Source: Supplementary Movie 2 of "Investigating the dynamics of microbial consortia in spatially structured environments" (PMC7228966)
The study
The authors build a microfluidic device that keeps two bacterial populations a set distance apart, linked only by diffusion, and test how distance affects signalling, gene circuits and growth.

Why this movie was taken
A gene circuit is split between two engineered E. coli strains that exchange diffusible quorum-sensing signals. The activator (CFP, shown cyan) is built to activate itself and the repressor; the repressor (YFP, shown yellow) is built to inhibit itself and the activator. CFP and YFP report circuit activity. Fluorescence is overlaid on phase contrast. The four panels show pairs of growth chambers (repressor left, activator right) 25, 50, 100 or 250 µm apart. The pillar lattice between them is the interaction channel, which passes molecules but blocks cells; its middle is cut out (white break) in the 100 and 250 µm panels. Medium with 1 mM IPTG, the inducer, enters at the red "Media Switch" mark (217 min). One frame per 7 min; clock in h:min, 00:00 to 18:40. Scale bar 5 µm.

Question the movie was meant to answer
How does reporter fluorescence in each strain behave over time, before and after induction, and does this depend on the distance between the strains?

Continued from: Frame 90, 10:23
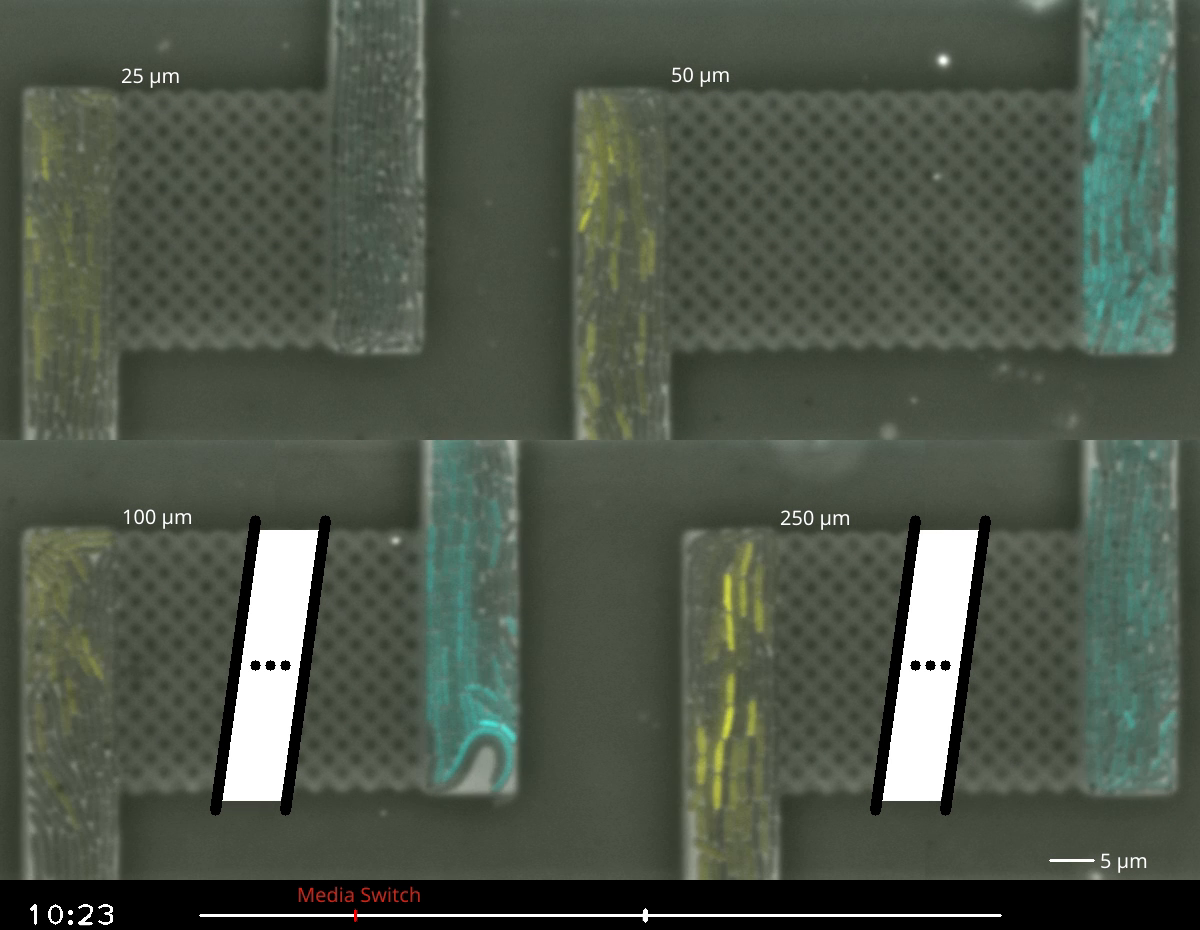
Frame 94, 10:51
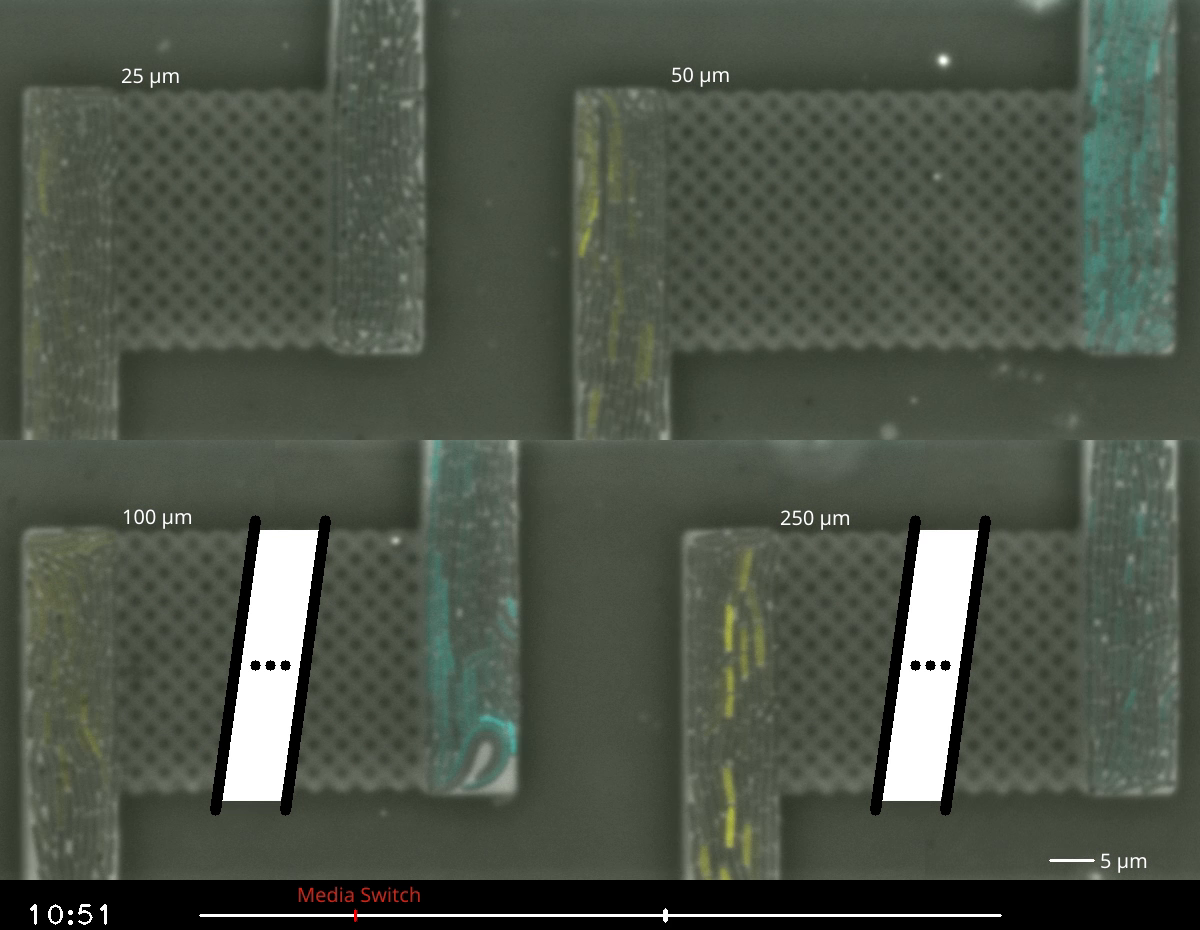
The pairs are now mostly switching off, and the 25 µm activators have aborted a pulse. Their trace of CFP disappears by about 10:37-10:44 without amplifying, while YFP in the repressors opposite sinks to a faint residue. This supports my view that repression held these activators back: the repressors at this spacing have again pulsed without a full CFP response. Stronger repressor signal across the shortest gap is a plausible reason, but one chamber cannot establish it.

At 50 µm, YFP retreats to a few files while CFP only eases, so the repressors again shut down first, probably through self-inhibition. At 250 µm the order reverses: CFP nearly vanishes, while a few repressor lineages stay bright, dimming slowly as they divide and growth carries many toward the open end.

The 100 µm activators lose CFP unevenly, keeping it in a channel-side file and in cells bent around the pocket. Confined cells there may grow more slowly and dilute CFP less. Opposite them, YFP becomes weak and more even; whether this is residue or a new rise is unclear.

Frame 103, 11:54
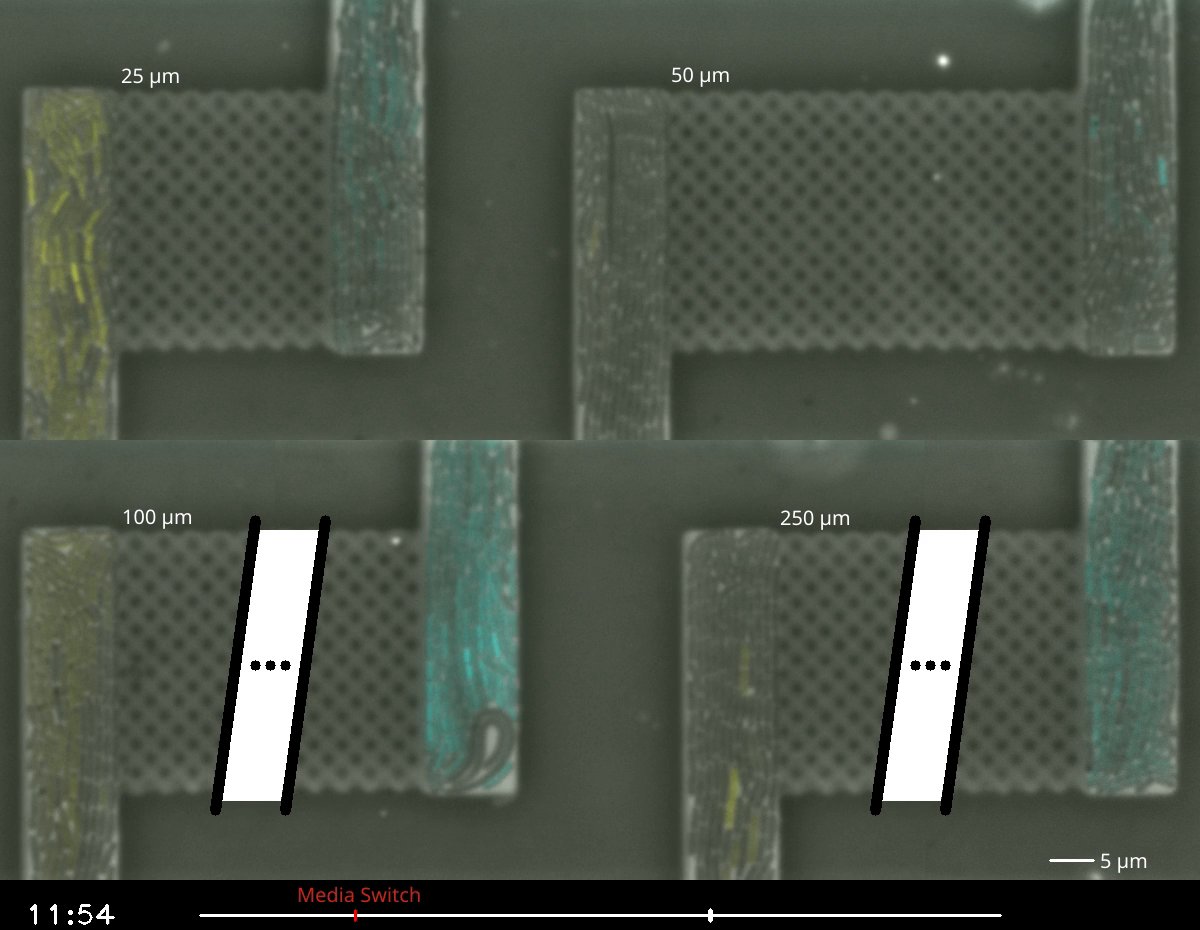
The circuit starts another pulse in three pairs while 50 µm switches off. At 100 µm, CFP rises broadly through the activators by 11:12–11:26 and amplifies, with weak, even YFP persisting opposite; that YFP was probably a low, sustained output rather than simple residue. The layer of cells lining the pocket, dark even while the cells just outside it were bright, does not light up in this pulse either, so it is probably a compromised or non-expressing filament. The CFP-bright cells that bent around it fade or are pushed aside, so their signal was probably leftover reporter.

At 250 µm, activators regain CFP from about 11:33–11:40, roughly 2.3 h after their last onset, matching the previous cycle. The repressors do not refire; their bright lineages dim and are carried out by growth. Activator firing can therefore precede any new YFP. Diffusion across the gap should take only minutes, so weak or diluted signal, or repressors still inhibited by their own last pulse, are likelier reasons than travel time.

At 25 µm, faint CFP appears by 11:40, before YFP jumps across many repressors by 11:54. With repressor output low beforehand, the activators respond this time, supporting release from repression.

At 50 µm, CFP is mostly lost by 11:26, leaving a few bright cells.

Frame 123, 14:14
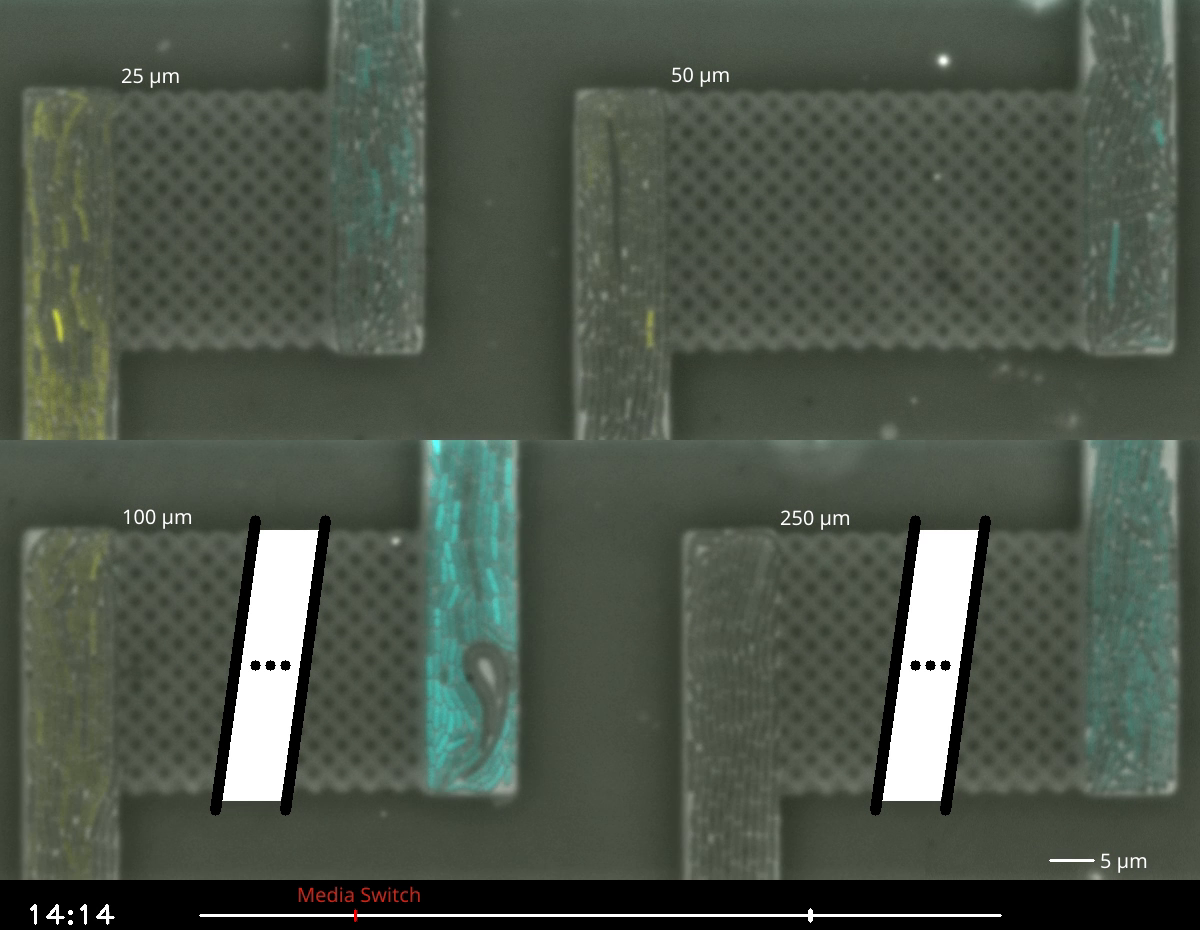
The circuit splits into different regimes. The 25 and 50 µm pairs keep cycling in both strains, the 250 µm activators cycle beside dark repressors, and the 100 µm activators stay on. At 25 µm, YFP falls from about 12:01 and CFP from about 12:08; both almost vanish by 13:53, then return together by 14:07–14:14, about 2.3 h after the last joint onset. At 50 µm, both strains fire by 12:15, and CFP peaks near 12:36 after YFP has begun to fall; YFP narrows to a few cells as CFP fades, leaving one bright activator file.

The 250 µm activators peak near 12:08, lose nearly all CFP by about 13:10 and refire by 13:46–13:53, about 2 h after their last onset, though no new YFP appears opposite. Repressor output below visibility could still reset them, or the activators may have their own negative feedback, such as enzymatic signal breakdown.

At 100 µm, CFP rises until about 12:45 and then holds high. YFP there disappears around 13:11–13:25 and returns from 13:32 without denting it. Average YFP is no weaker than when it accompanied the end of earlier pulses, so these activators have probably become less responsive to repression, for instance through higher circuit dose, rather than simply receiving less.

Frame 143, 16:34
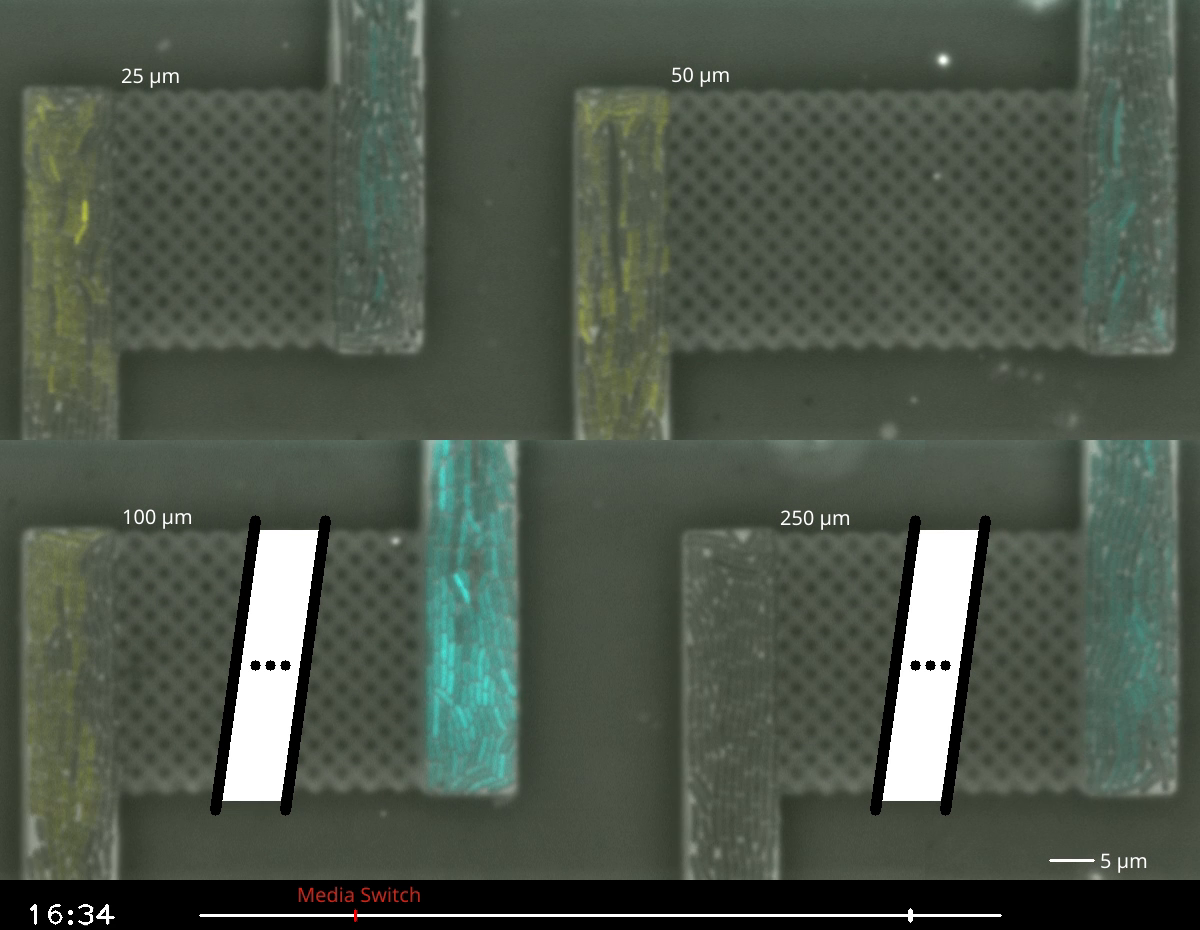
The circuits settle into rhythms of about 2 to 2.4 h, but the strains need not cycle together. At 25 µm, YFP fades by 15:03 and CFP by 16:13, and both return by 16:34. The 50 µm pair fires by 14:21–14:35, loses nearly all YFP by 16:13 and refires by 16:34, while a few activators keep CFP.

At 250 µm, activators lose CFP by about 15:30, relight from about 15:52, peak near 16:20 and are already fading by 16:34, opposite dark repressors, which may have lost working circuits, receive too little signal, or respond below visibility. The 100 µm pair shows the converse: YFP vanishes by 15:24 and returns weakly at 16:06–16:13, then strongly at 16:34, while CFP stays high and climbs, so repressors can probably cycle through their own inhibition. Growing activators there push the pocket outward until it disappears by about 16:06, so their persistent CFP reflects continuing synthesis rather than stalled growth.

YFP now rises almost in the same frame at 25, 50 and 100 µm, whereas the 250 µm activators are a phase ahead. The coincidence could be chance and similar periods, or a shared cue such as signal carried by the medium.

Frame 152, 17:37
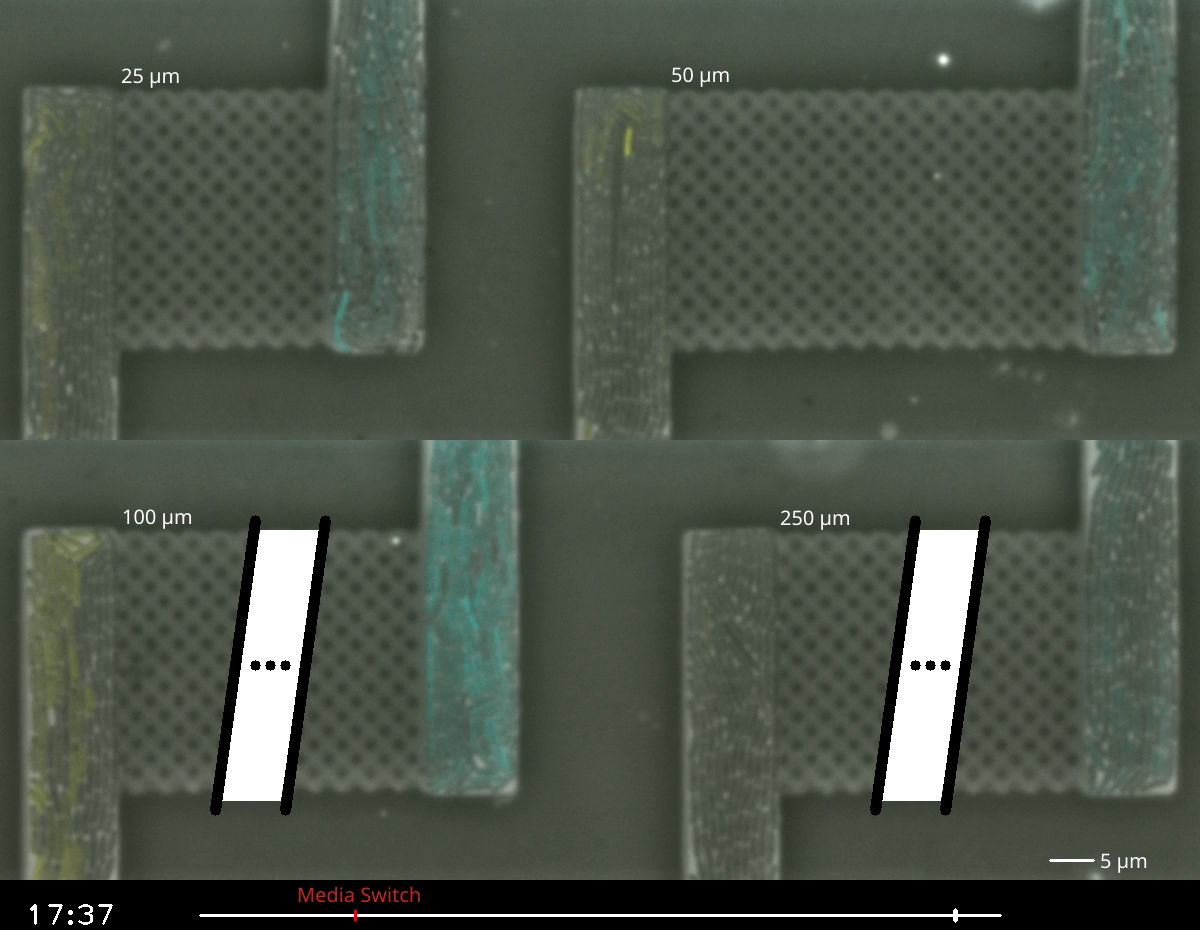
The repressors at 100 µm finally help shut their activators down, or so the timing suggests. YFP there strengthens to about twice any earlier level by 16:48–16:55, CFP peaks around 17:02, and then CFP fades across the whole activator population by 17:37. The steep late drop probably needs proteolysis as well as growth dilution. The weaker repressor output of the past five hours did not end this pulse, so these activators may need repression above a threshold. Falling activator signal itself could also speed the collapse.

At 25 and 50 µm, the repressors again switch off first: YFP peaks near 16:41 and most is gone by 17:23–17:37, apart from a few bright cells. CFP outlasts it, peaking about 16:55 in both and fading more slowly, consistent with repressor self-inhibition.

The 250 µm activators nearly lose CFP by 17:02–17:16, then show a faint tint by 17:37. That would be slightly early for their roughly 2 h rhythm, so renewed firing is uncertain. At most a trace of YFP appears opposite, still leaving open whether those repressors retain working circuits.

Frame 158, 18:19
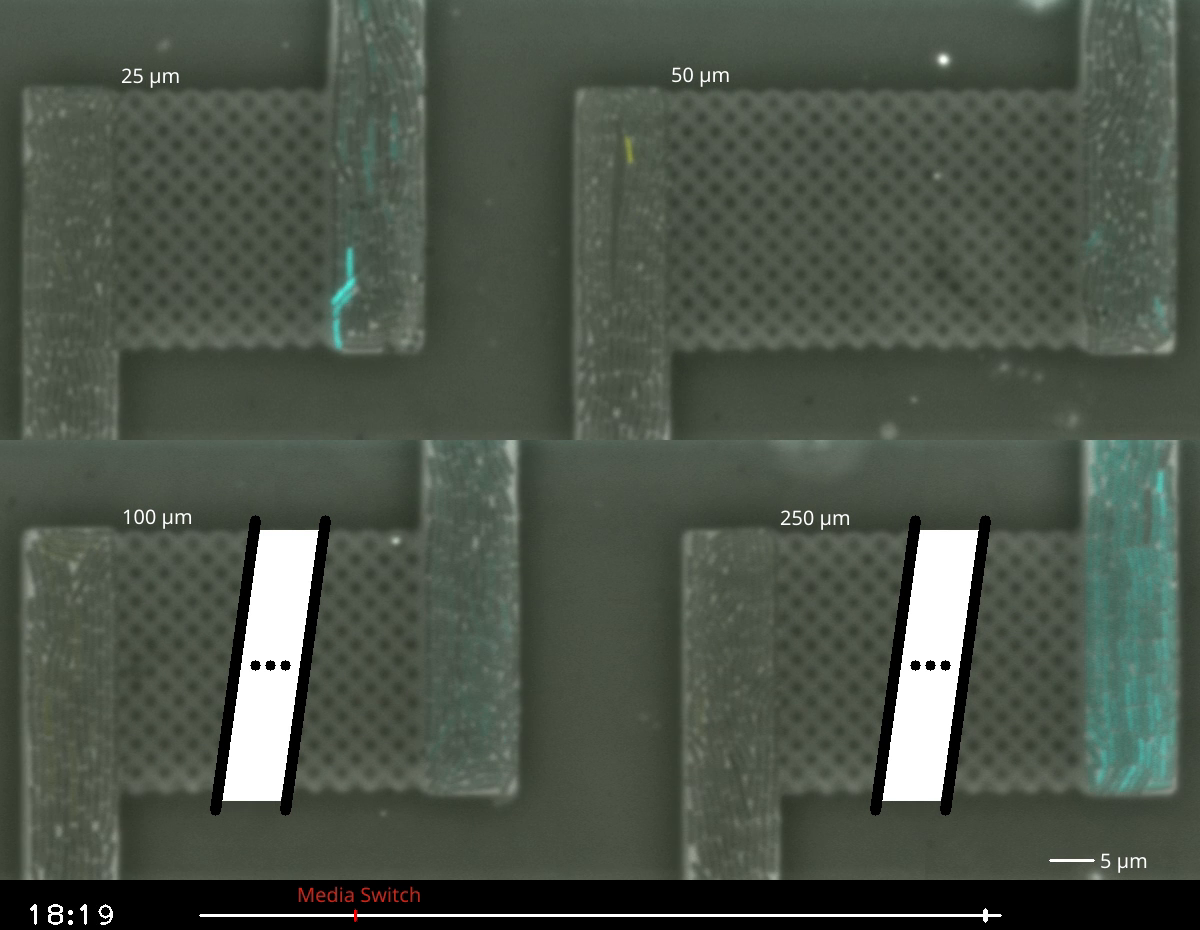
The 250 µm activators fire again, so the faint tint at 17:37 was a real onset. CFP spreads weakly through the chamber by 17:51, then amplifies steadily to 18:19, strongest at the closed end and in files away from the channel. This rise comes about 1.8 h after the last one, so their rhythm stays close to 2 h. The repressors opposite stay essentially dark, again suggesting that visible YFP is not needed for each cycle.

At 100 µm, CFP collapses by about 18:05, halving roughly every 15 min, probably too fast for growth dilution alone. YFP fades more slowly, so here the activators go dark before the repressors, unlike at 25 and 50 µm. That fits repressors silencing the activators, then losing the signal that drives them. A slight CFP tint at 18:19 may herald refiring.

The 25 and 50 µm populations switch off almost fully. One 25 µm channel-side activator lineage instead grows and brightens strongly from about 17:44, so it is making CFP, probably escaping repression. The lone bright 50 µm repressor barely grows or moves, probably stalled and retaining old YFP, which slowly dims.

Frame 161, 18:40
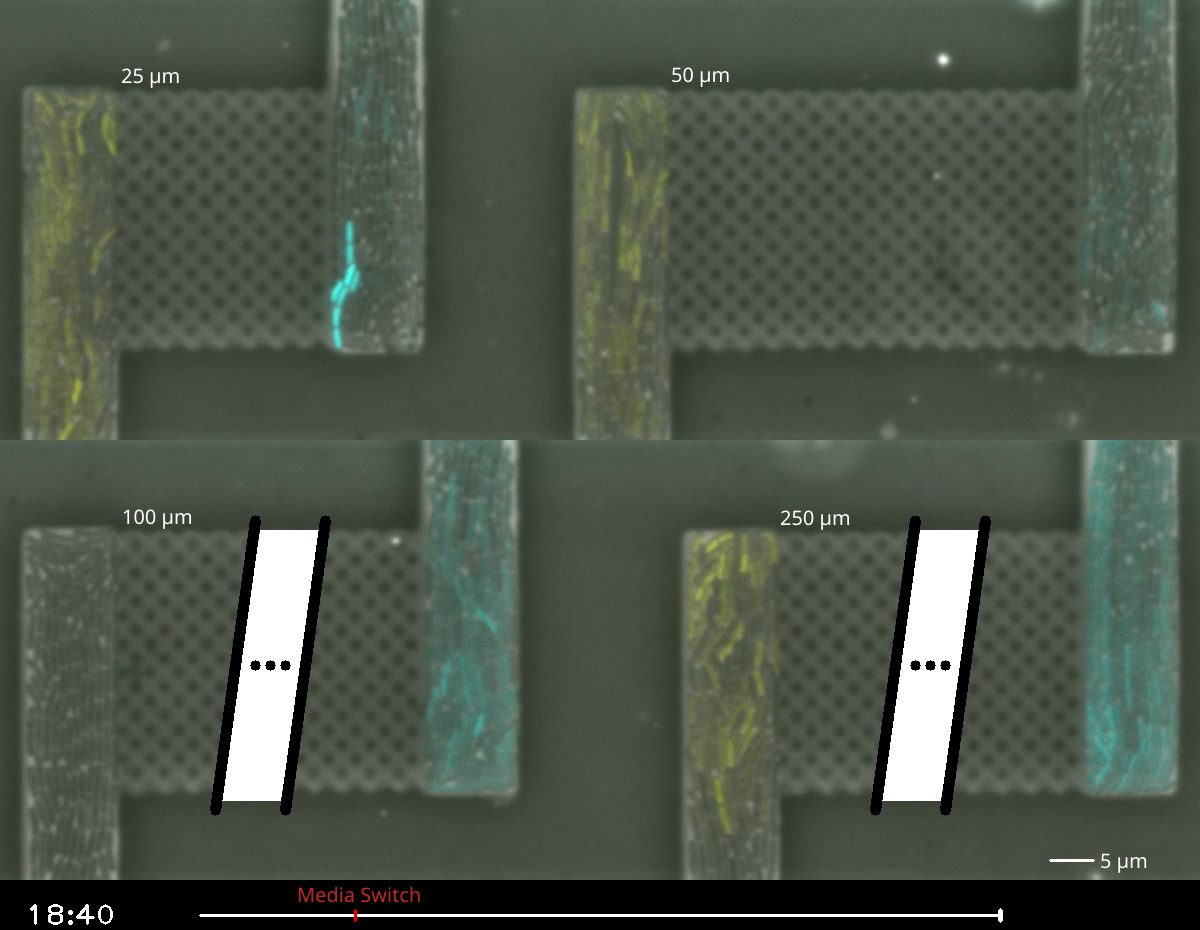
The 250 µm repressors fire again: YFP appears near the closed end by 18:33 and in many cells by 18:40. They still carry a working circuit, so my suggestion that they had lost it was wrong. This rise follows the activators' CFP onset by nearly an hour, far longer than diffusion should need to cross the gap. Signal therefore probably had to build up to a threshold, and this CFP pulse is the strongest there since the second; weaker ones drew no visible YFP. CFP opposite has eased slightly since 18:26, but repression would not have had long to act.

At 25 and 50 µm, the repressors restart about 2 h after their last rise, by 18:33 and 18:40, while most activators stay dark. They are probably escaping self-inhibition with little activator signal. The bright 25 µm activator lineage still grows, divides and brightens.

At 100 µm, the reverse holds: activators relight unevenly as the repressors go dark, supporting release from repression.

Both strains thus keep pulsing at every spacing to the end, but their coordination varies. Distance does not simply set the timing, although one chamber per spacing cannot exclude an effect.

